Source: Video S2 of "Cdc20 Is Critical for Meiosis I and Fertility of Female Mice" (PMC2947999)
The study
The authors made mice with graded reductions in Cdc20, the protein that activates the anaphase-promoting complex (APC/C), and examined fertility, chromosome numbers and cell division in germ cells.

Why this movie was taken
It is one of two example movies of Cdc20 −/H primary oocytes (one null and one hypomorphic allele, so low Cdc20) filmed in culture during meiosis I. Oocytes from 3- to 4-week-old females were injected at the germinal vesicle stage with H2B-mRFP mRNA, which marks chromosomes red, then released from prophase arrest by removing dbcAMP. Filming began about 1 h after germinal vesicle breakdown, at 37°C, with a 40x objective. Left panel: transmitted light (DIC according to the methods) with the red signal overlaid; right panel: red signal alone. Parts of neighbouring cells show at the edges. Frames are about 20 min apart; the printed clock (h:min:s) runs from 0 to about 7 h 40 min and counts from the start of the movie. No scale bar.

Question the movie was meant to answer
How do the chromosomes behave, in position, arrangement and movement, while this oocyte goes through meiosis I?

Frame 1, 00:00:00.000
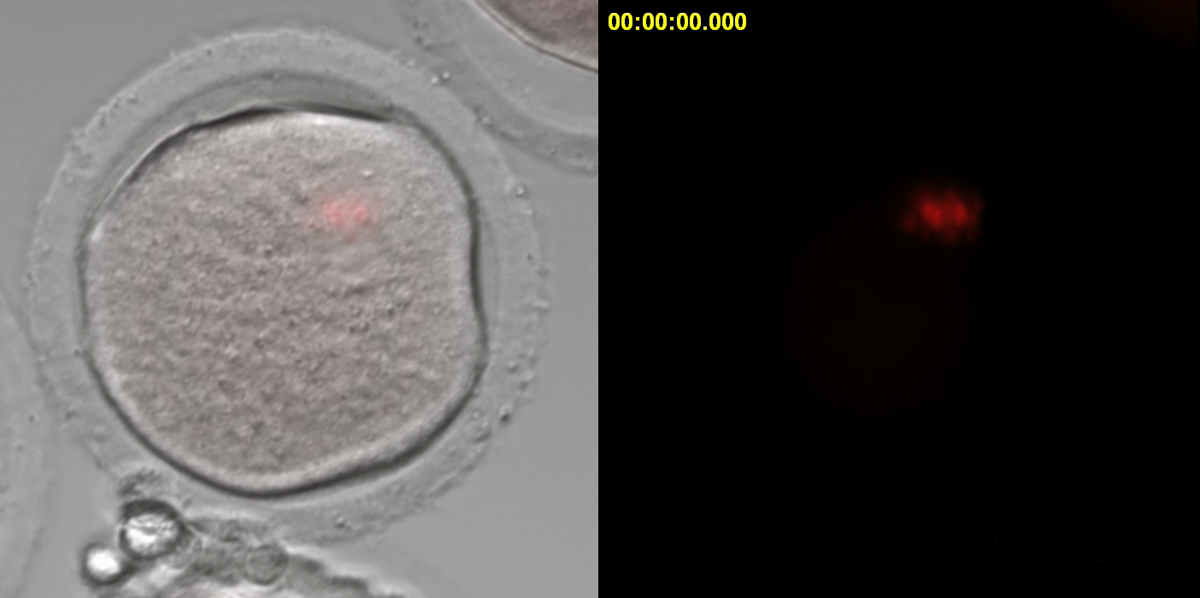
This fully grown mouse oocyte sits inside its zona pellucida and has re-entered meiosis I. While dbcAMP was present, high cAMP signalling kept CDK1 low and held the cell in prophase. Its removal lets CDK1 rise, the germinal vesicle break down and the chromosomes condense. In normal mouse oocytes, microtubules then build a spindle without centrioles around 20 bivalents, the paired homologues, and actin helps carry the spindle to the cortex. Once the spindle checkpoint relaxes, Cdc20 activates APC/C, which destroys securin and cyclin B1. Separase can then cut cohesin along the chromosome arms, homologues part, and one set leaves in a small polar body. With little Cdc20, the experiment asks whether this switch still works, and whether chromosomes align and separate in good order.

The oocyte is now probably in early prometaphase, about 1 h after breakdown: no nucleus remains in the granular cytoplasm, and no polar body has formed. H2B-mRFP shows the chromosomes gathered in one irregular cluster of unequal clumps, with no clear metaphase plate. Individual bivalents cannot be counted in this blurred view, and the spindle is unlabelled. The cluster already lies off-centre, nearer one side of the cortex; a single frame cannot tell whether it moved there or the nucleus was eccentric.

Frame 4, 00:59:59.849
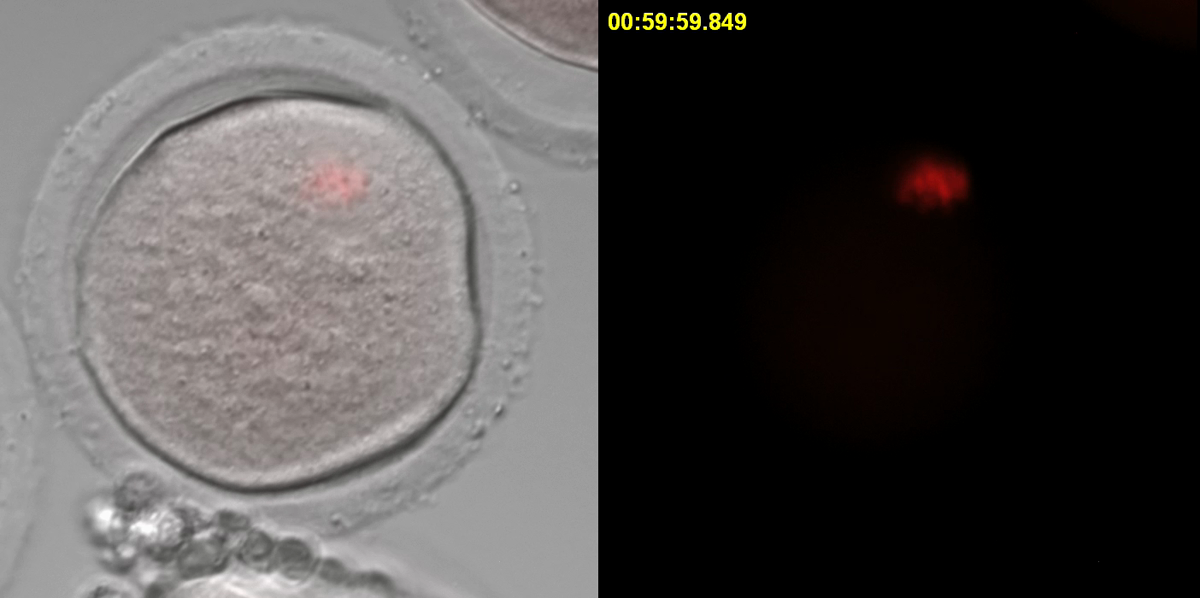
The oocyte is still in prometaphase, about 2 h after breakdown, and is probably gathering its bivalents onto a forming spindle without yet compacting or aligning them. H2B-mRFP shows the clumps still spread in one broad, flattened cluster of nearly the same extent as an hour earlier; they shift within it, but no clear plate has formed and no homologues have parted. Microtubules making and losing attachments would rearrange bivalents this way; focus could account for part of the change.

The cluster also creeps toward the nearest cortex. Part of its displacement follows a shift of the oocyte itself, but its distance from the cortex still falls from about 25% to 21% of the oocyte diameter. This could be early actin-driven transport, or a small shift of the young spindle; the unlabelled spindle leaves this open. The cytoplasm near the chromosomes looks less granular, as expected where a spindle excludes organelles.

The absence of anaphase says little yet about low Cdc20, because normal mouse oocytes also spend hours in prometaphase before APC/C-Cdc20 triggers separation.

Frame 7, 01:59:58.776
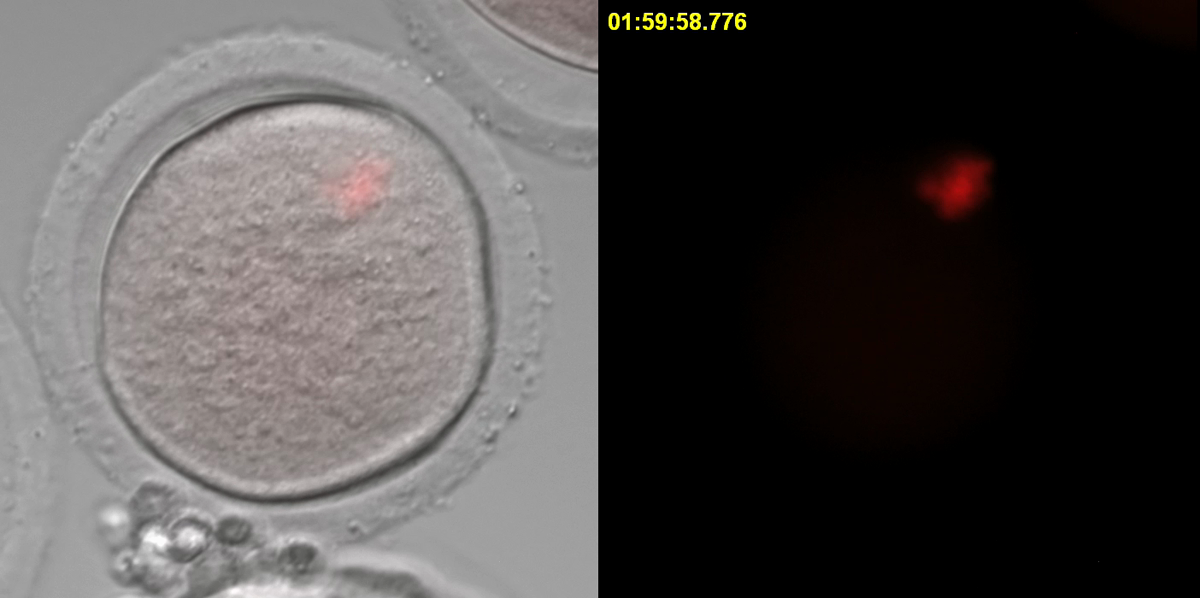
The oocyte stays in prometaphase, now about 3 h after breakdown, and its bivalents keep being rearranged without settling into a plate. H2B-mRFP shows the chromosome mass changing from flattened to rounded, then more compact, and now to an irregular shape with short projecting arms. A narrow gap crosses the mass briefly at about 1 h 40 min but does not persist, so it is not homologue separation. Forming spindle microtubules are probably turning and pulling bivalents as attachments are made and lost, although tilting of the whole spindle could give similar changes. In normal mouse oocytes, bivalents also need several hours to gain stable attachments, so this does not yet show a Cdc20 defect.

The chromosomes do not get closer to the cortex overall: they shift slightly outward, then back, while the whole oocyte drifts. This weakens the earlier suggestion of actin-driven transport. No polar body is forming, consistent with APC/C-Cdc20 not yet having triggered anaphase.

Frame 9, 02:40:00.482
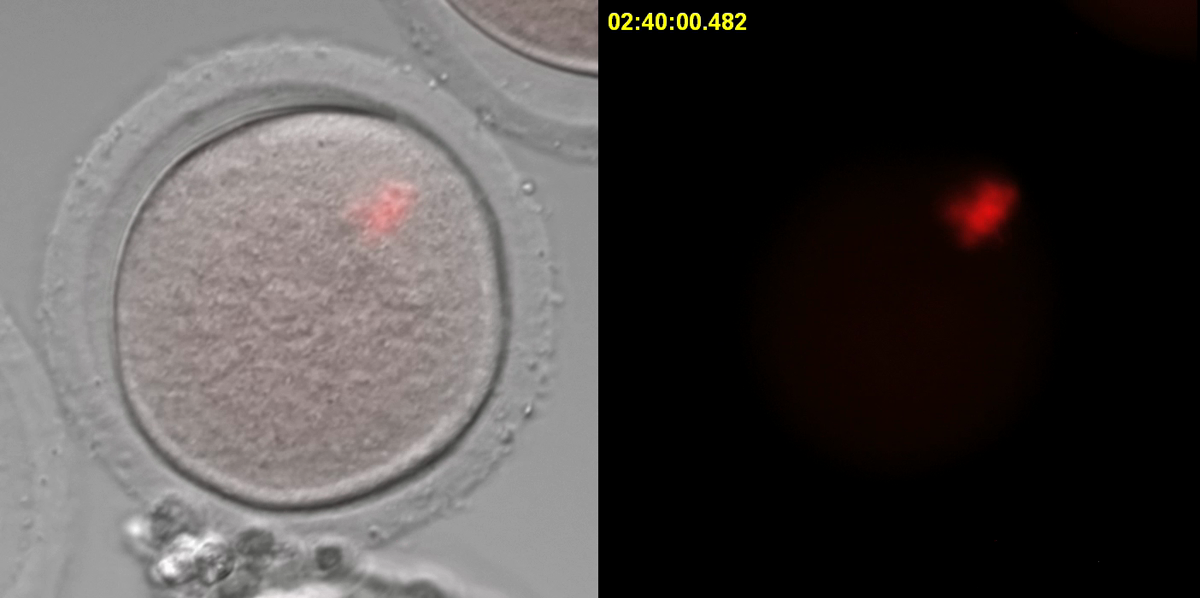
The oocyte is still in prometaphase, about 3 h 40 min after breakdown, but its bivalents now seem to be gathering along a common line. H2B-mRFP shows the irregular mass becoming a short, dense bar by 2 h 20 min and keeping that form, with some chromosome material still projecting from one side. Spindle microtubules are probably drawing bivalents toward an equator while a few lag behind. A tilt that brings the group closer to edge-on would look similar, so this is at most an incomplete plate.

The bar points roughly toward the nearest cortex. If it is a young plate, the unseen spindle would lie roughly parallel to the surface. Allowing for the oocyte's drift, the chromosomes shift sideways but come no closer to the cortex, so there is still no sign of outward transport. The cytoplasmic granules barely turn, and not in the same direction, so the young spindle is probably sliding through the cytoplasm rather than being carried round by a rotating cell.

No homologues have separated and no polar body is forming, which is still within normal timing.

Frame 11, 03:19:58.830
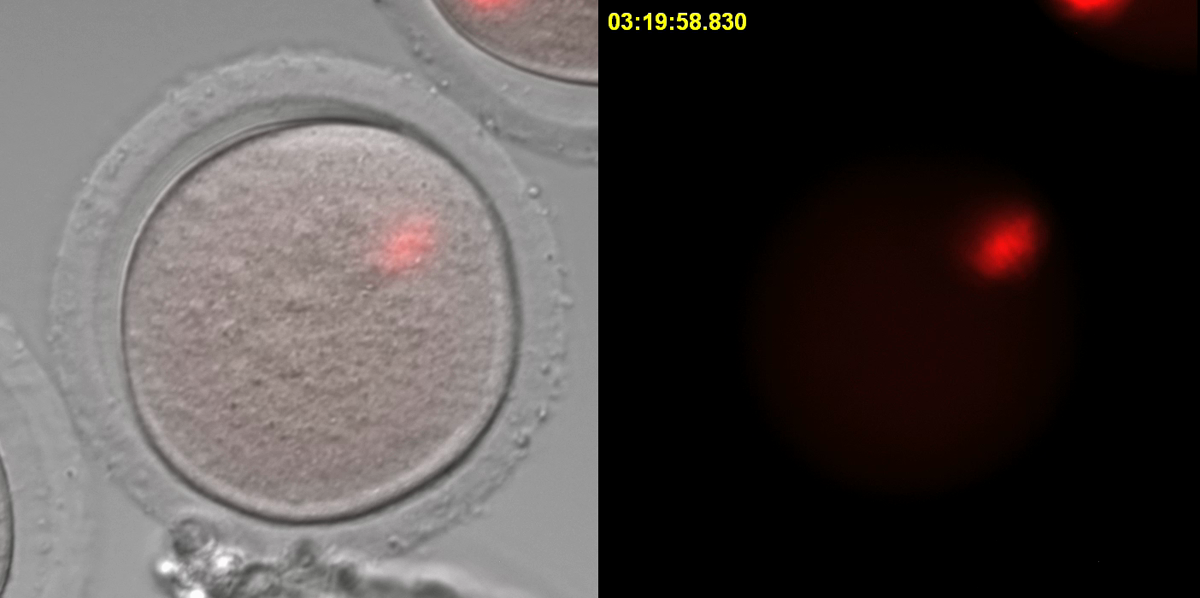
The oocyte is in late prometaphase, about 4 h 20 min after breakdown, and is probably drawing its remaining outlying bivalents into the main group. H2B-mRFP shows the material that projected from the side of the bar largely merging into it by 3 h, leaving a short oval whose long axis keeps its direction. Holding that axis for an hour after so much reshaping suggests that spindle microtubules now restrain the bivalents better. A thin, straight plate is still not resolved, and the mass looks broader and softer at the end, so slight defocus may hide stragglers.

Allowing for the oocyte's drift, the chromosomes continue sideways along the periphery without nearing the cortex. They have moved about 20° round the cell since 2 h while the granules scarcely turn in the image plane, so the spindle probably slides through the cytoplasm; outward transport remains unsupported.

The chromosomes stay in one mass and no polar body is forming, so APC/C-Cdc20 has apparently not yet triggered anaphase, as expected this early even in normal oocytes.

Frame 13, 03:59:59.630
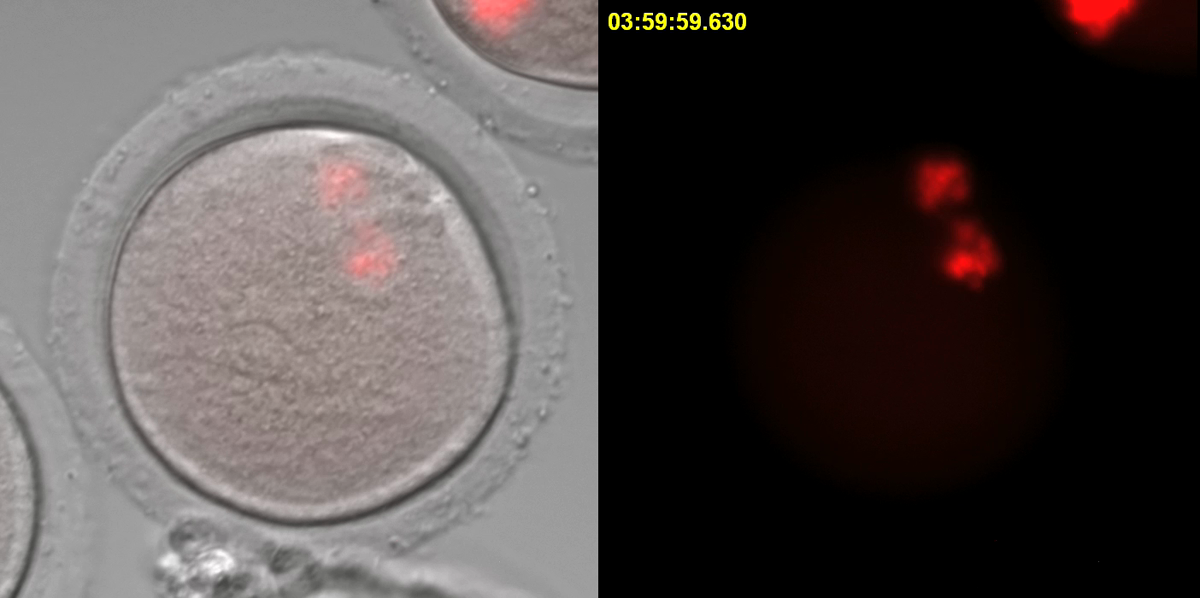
The oocyte has entered anaphase I, about 5 h after breakdown. H2B-mRFP shows the bivalents drawing into a smoother, metaphase-like bar at 3 h 40 min, then two separate chromosome masses by 4 h. Even this low Cdc20 dose has probably activated APC/C enough to destroy securin and cyclin B1, freeing separase to cut arm cohesin while the spindle pulls homologues apart. This is early rather than late: in one study of normal mouse oocytes anaphase and extrusion came 7-9 h after breakdown (PMC6168559), and metaphase I can last about 4 h (PMC6680117), whereas a plate-like bar precedes separation here by at most a few frames. Strain and culture differ, so this does not show a premature anaphase, but it gives no sign of delay.

One set now lies nearer the cortex, the other about twice as deep. They separate crosswise to the former bar, supporting a metaphase plate, but at an oblique angle. The spindle may have rotated or slid during anaphase, or the whole oocyte turned, since its granule pattern cannot be followed across this step. The nearby cortex looks flattened and uneven, perhaps actomyosin remodelling, but no polar body has formed.

The inner set is ragged, with fainter clumps trailing toward its partner. These could be lagging chromosomes, but overlap and focus prevent counting them or proving missegregation.

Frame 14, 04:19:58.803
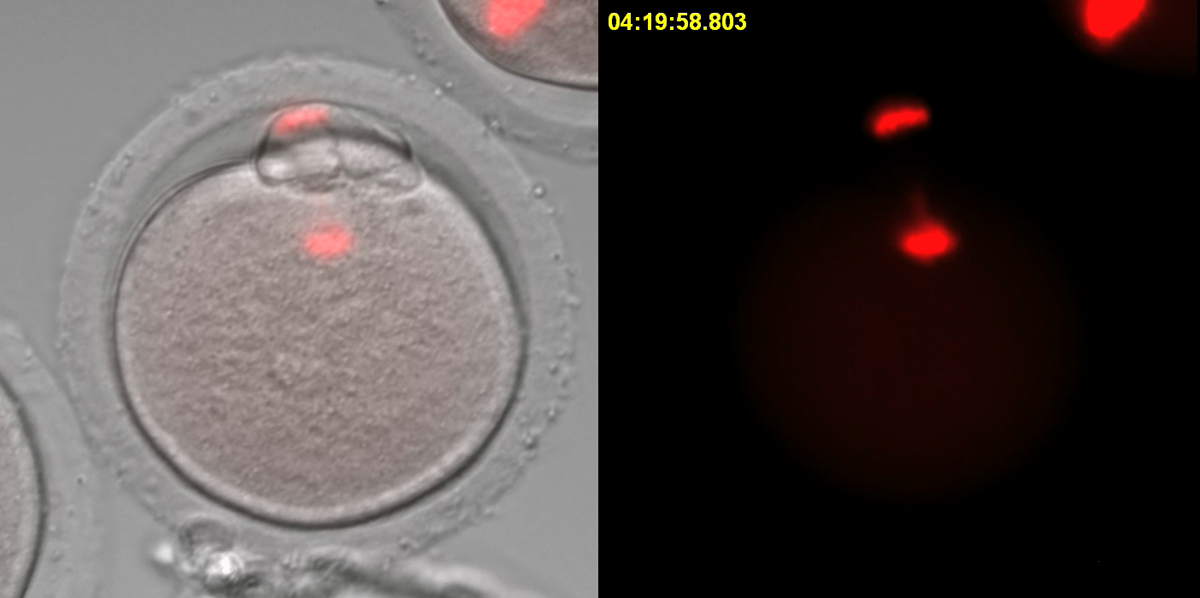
The oocyte has carried one chromosome set into a first polar body, about 5 h 20 min after breakdown. The polar body bulges beneath the zona near the cortex that looked flattened before, with one H2B-mRFP bar at its outer edge and the other set kept in the oocyte. The sets are now farther apart, about 31% of the oocyte diameter against 20% at 4 h, and lie along a line nearly perpendicular to the surface. The spindle has probably elongated and turned while cortical actomyosin pinched off the bulge, though turning of the whole oocyte may contribute. In normal oocytes, actin drives the spindle into the cortex after anaphase begins and so raises the protrusion (PMC6168559). Whether the membrane has fully sealed cannot be seen.

Both sets have tightened into dense, roughly parallel bars, as expected when chromosomes gather at the spindle poles, though sharper focus may contribute. Most of the trailing clumps noted earlier have joined them, so they were probably late movers. One faint streak still extends from the oocyte's set toward the polar body: perhaps a lagging chromosome or stretched chromatin. Low Cdc20 therefore still permits division here, but equal segregation is unproven.

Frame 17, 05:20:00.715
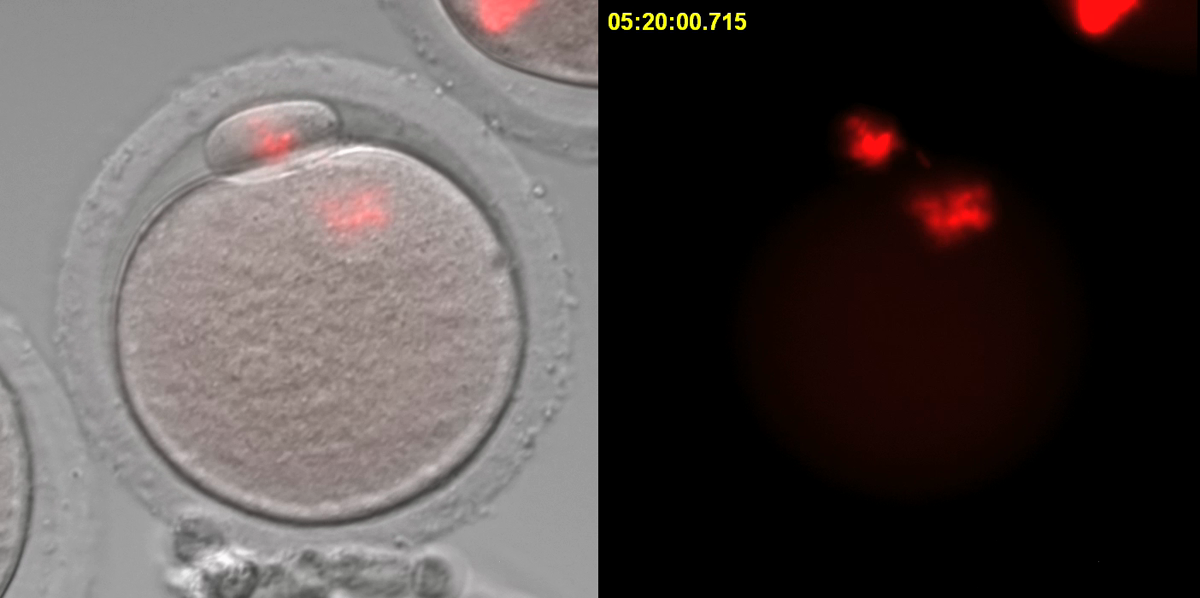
The oocyte has finished shaping its first polar body and is probably passing through the brief gap before meiosis II. The polar body loses its lobes and becomes a smooth oval by 5 h, with a continuous border against the oocyte, so cytokinesis looks close to complete. It also slides sideways along the surface while the oocyte's set shifts the other way and rises toward the cortex, as if the stiff anaphase spindle no longer holds them in line.

Both H2B-mRFP bars loosen after 4 h 40 min into broader, lumpy groups. No nucleus forms around the oocyte's set. In normal oocytes, a short interkinesis with partly decondensed chromatin follows anaphase I by about 40 min and lasts about as long before meiosis II prometaphase (PMC6680117), which fits this loosening. Cyclin B1 then reaccumulates, CDK1 rises again and a second spindle forms; none of these is labelled here.

The streak persists: a spot between the sets, then a thread, now a short fragment near the polar body junction. This favours a lagging chromosome or stretched chromatin caught at the division site. The fragment carries only about 1% of the signal of the oocyte's set, so it is a thin or defocused remnant rather than clearly a whole chromosome. Its final side remains unknown, so missegregation is possible but unproven.

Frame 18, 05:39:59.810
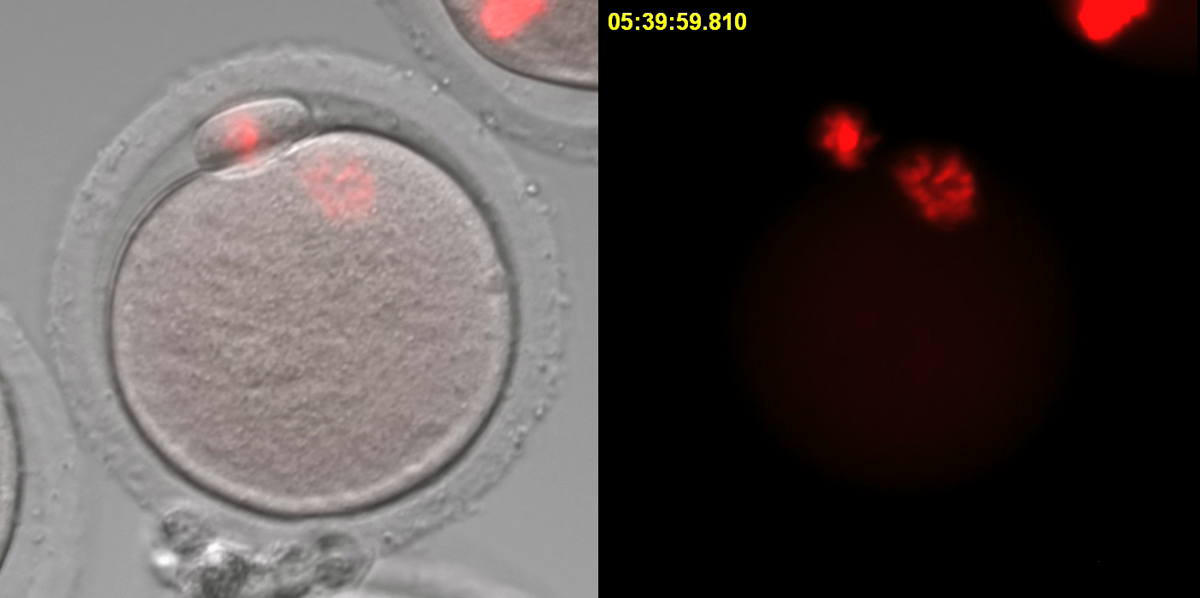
The oocyte appears to be progressing into meiosis II: its chromosomes remain condensed and are spreading into separate units. H2B-mRFP shows the lumpy group opening into a rounded cluster of short rods around a paler centre, with no nucleus re-forming. These rods are probably dyads, sister chromatids still held by centromeric cohesin, on a new spindle in prometaphase. Microtubules pushing them outward could produce this spread, although a turn of the group toward the viewer would also make individual rods clearer. Some still overlap, so a reliable count is not possible.

Allowing for the cell's drift, this group edges slightly nearer the cortex, while the polar body continues sliding sideways.

The isolated fragment is no longer visible. A short spur now projects from the polar body's set toward the oocyte, so the fragment may have joined that set, but it could also have left focus. The polar body's chromatin gathers around a dense core and does not spread like the oocyte's set.

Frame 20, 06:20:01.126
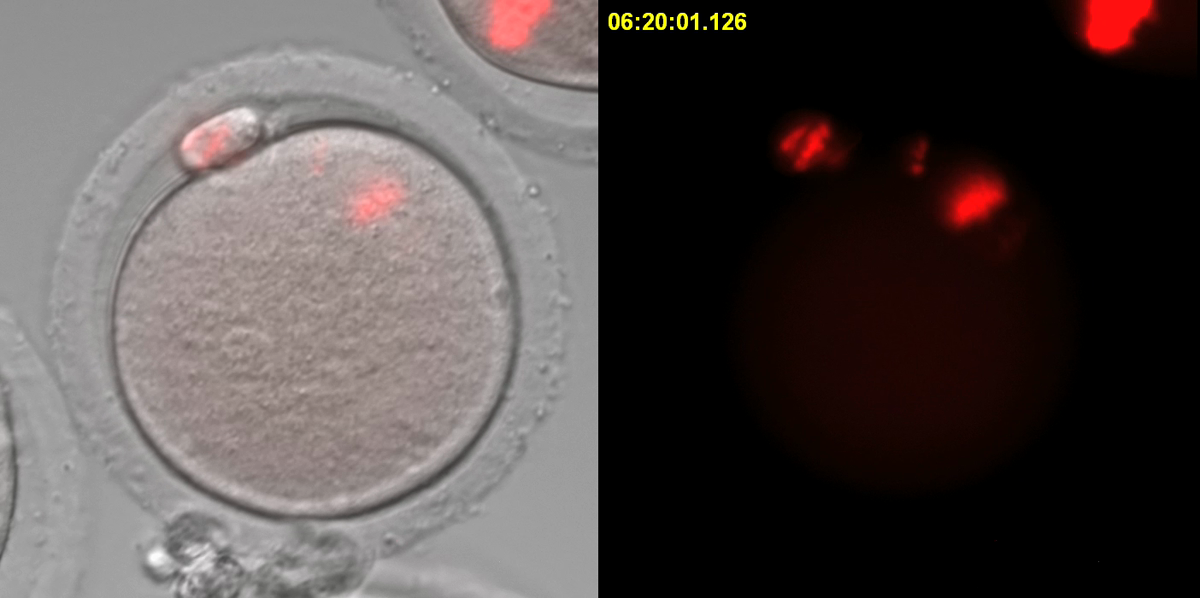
The oocyte appears to be aligning its chromosomes for metaphase II, but a few remain outside the plate. H2B-mRFP shows the open cluster becoming brighter on one side by 6 h, then closing into a dense, short bar. A second bipolar spindle is probably drawing the dyads to its equator, though turning edge-on may exaggerate the compaction. If the bar is a plate, the spindle lies about 30° from parallel to the cortex; the normal meiosis II spindle lies parallel.

A small separate clump appears by 6 h and lengthens into two joined parts, beneath the cortex on the polar body side. It holds roughly 5% of the main group's signal, about what one dyad in twenty would give, and several times more than the earlier fragment. It is therefore unlikely to be that fragment alone, unless focus hid most of it, and may be a dyad that left the open cluster. In normal oocytes a few chromosomes also travel toward a pole before congressing, which takes about 70 min (PMC6680117), so incomplete alignment is not yet abnormal. A fainter patch lies beyond the opposite face of the bar. Both sit roughly along the presumed spindle axis, so they may be unaligned chromosomes near the poles, though the patch is not resolved as one.

The polar body slides farther away and looks smaller, while its chromatin resolves into nearly parallel rods.

